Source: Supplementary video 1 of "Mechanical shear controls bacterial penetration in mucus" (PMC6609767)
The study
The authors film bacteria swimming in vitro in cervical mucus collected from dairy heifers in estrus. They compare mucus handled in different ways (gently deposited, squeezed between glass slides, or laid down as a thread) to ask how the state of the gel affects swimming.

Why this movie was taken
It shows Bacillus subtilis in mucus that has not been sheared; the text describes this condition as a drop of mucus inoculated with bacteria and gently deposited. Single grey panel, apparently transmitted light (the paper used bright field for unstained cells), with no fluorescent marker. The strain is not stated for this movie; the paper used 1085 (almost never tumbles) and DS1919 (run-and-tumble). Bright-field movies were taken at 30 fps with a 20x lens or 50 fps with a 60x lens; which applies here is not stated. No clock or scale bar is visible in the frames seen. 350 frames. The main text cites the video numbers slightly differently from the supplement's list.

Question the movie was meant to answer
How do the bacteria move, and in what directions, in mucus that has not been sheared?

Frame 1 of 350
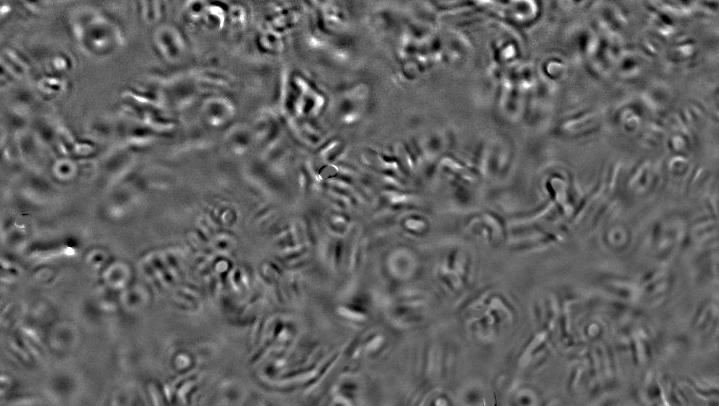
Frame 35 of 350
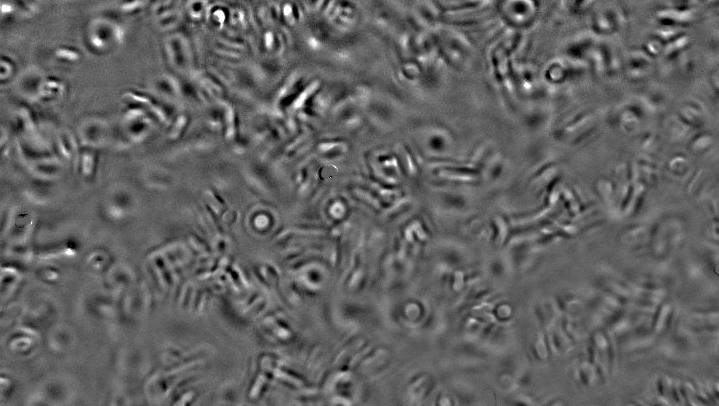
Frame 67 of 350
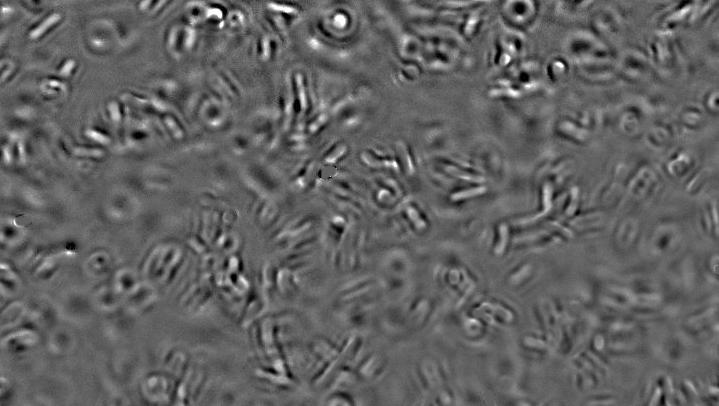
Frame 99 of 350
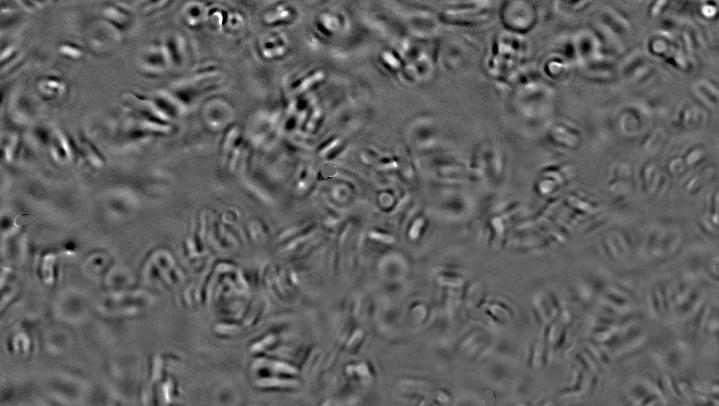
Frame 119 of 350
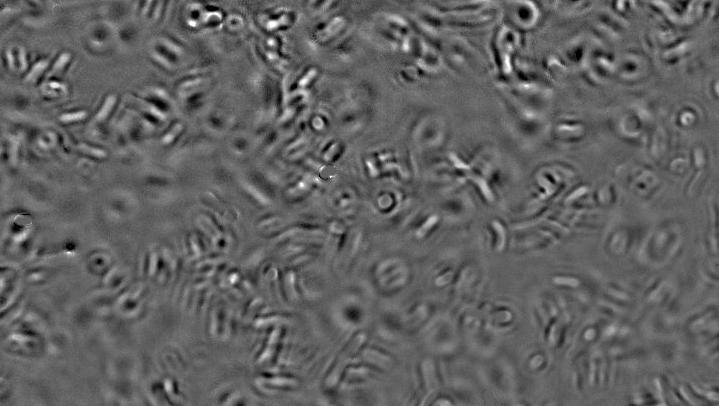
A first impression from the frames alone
Free cells almost never swim left or up-left, although no single line confines them. The notes count 121 straight runs: 37 right, 23 right-up, 14 right-down, 30 down, 13 down-left, 4 up, and none straight left or clearly up-left. The excess holds from start to end, and speed hardly varies with heading. This is a polar bias, because travel along an aligned fibre would normally be possible both ways. It is unexpected if gently deposited mucus simply gives random directions. Possible causes (inference) are an invasion flux away from the inoculum, taxis to oxygen or nutrients, or swimming near a surface. Bulk flow is an unlikely cause because the gel drifts at roughly a hundredth of runner speed.

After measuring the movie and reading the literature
Almost no swimmers head left in unsheared mucus
In the one movie offered as the example of randomly oriented swimming in undisturbed mucus, only 1 of 102 tracked fast runs of bacteria went left or up-left although paths cross at many angles; why that sector is empty is untested.

What could not be tested comes first. There is one field of unsheared mucus, with no record of strain, inoculation point or air edge, and no second field or rotated slide. The cause is therefore open, and the claim covers only fast, in-focus runs in this movie.

The paper uses this condition as its disordered reference: bacteria in a gently deposited, inoculated drop are said to be randomly oriented. Paths do cross: 147 of 264 neighbouring run pairs differ by more than 45 degrees in axis. Headings, however, are not random. Of 102 separate runs, 27 go right, 25 up-right, 13 down-right, 20 down, 13 down-left, three up, one left and none up-left. A sector of 89 degrees is empty, and 85 of 102 runs lie in the forward half-plane. Bright and dark spots tracked separately agree, reversal returns nearly the same headings, and shuffling removes the runs. Artificial left and up-left runners were recovered in 21 of 30 cases. Runs found only with a blurrier filter include none in the missing sector, although recovery of blurred cells was not calibrated.

Some measurements narrow the claim. Travel along the up-right/down-left diagonal is two-way. The left third of the field is weakly polar and partly aligned, and neither of its blocks is convincing alone. A detection-free Fourier measure supports the right-over-left and down-right-over-up-left excess at the main swimming speed, but shows no excess at 30 degrees and little or none at other speeds. So the firm result is an almost empty left/up-left sector, not uniform one-way streaming.

Flow is an unlikely cause: speed barely depends on heading, and gel drift is about one percent of it or less.

The best guess is that straight swimmers arrive from a denser side and few have turned back. The squeezed-mucus movie, with a known source, gives one-way headings with the same tracker, in nearly the opposite image direction. Against this, the drop is described as inoculated, most runs begin in mid-field, and the side nearest the supposed source is the least polar. Attraction to oxygen, which B. subtilis is known to follow, and guidance by local structure or a sloping edge remain. Favoured runs were not significantly longer, a weak test. The thin-film movie did not serve as a two-way control.

The paper's text and the figures viewed neither report nor plot this polarity. Directed invasion is familiar from the paper itself, so this is a new case of a known kind and mainly a caution about calling this movie random.

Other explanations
(a) Taxis to oxygen or nutrient (about 25%, inferred). For: B. subtilis migrates to the highest oxygen (PMC5516866). Against: run duration did not rise with alignment (Spearman -0.08, p 0.44); medians were 12 frames forward and 10 backward, and focus truncates runs, so the test is weak. A non-tumbler would bias poorly, but the strain is unstated.
(b) Local structure or drop-edge guidance (about 20%). For: nematic order 0.48 at upper left, two-way diagonal travel, heading maxima near +25 and -95 deg; headings follow the height gradient in the meniscus. Against: paths cross steeply elsewhere, and an axis alone does not choose a direction.
(c) Surface or shear steering (about 7%). Mean turning 0.15+/-0.09 deg/frame, not clearly non-zero; not excluded.
(d) Bulk flow, tracker or display artefact (about 3%). Against: near-uniform speed, reversal, shuffle, injection and Video 2 controls, no duplicated frames. Frame contrast dips mid-movie, suggesting background processing, which should not make headings one-sided.

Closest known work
PMC6609767 (source, opened; nearest): one-way parallel invasion of squeezed mucus from a broth drop. Same: one-sided headings of straight swimmers in mucus. Differs: parallel paths and a known source there; crossing paths in a drop called random here. PMC5516866 (opened, passages): B. subtilis aerotaxis to maximum oxygen. Same: species, directed migration. Differs: controlled gradient, no mucus. PMC13554207 (not opened; abstract snippet): Vibrio chemotactic drift in mucus-mimicking gels; differs in species and gel. PMC548973 could not be opened and is only a lead. Left as new: the heading count in this one unsheared field.

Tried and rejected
Plain space-time correlation was dominated by trapped, wiggling cells. The first full tracking run gave no output and was rerun at a higher threshold. Bulk advection, tracker blindness to in-focus left runners, and time-order artefacts were tested and rejected. The run-length test for taxis was null but weak. Video 3 failed as a balanced two-way control. Absolute speed was not used because frame interval and pixel size are unknown.

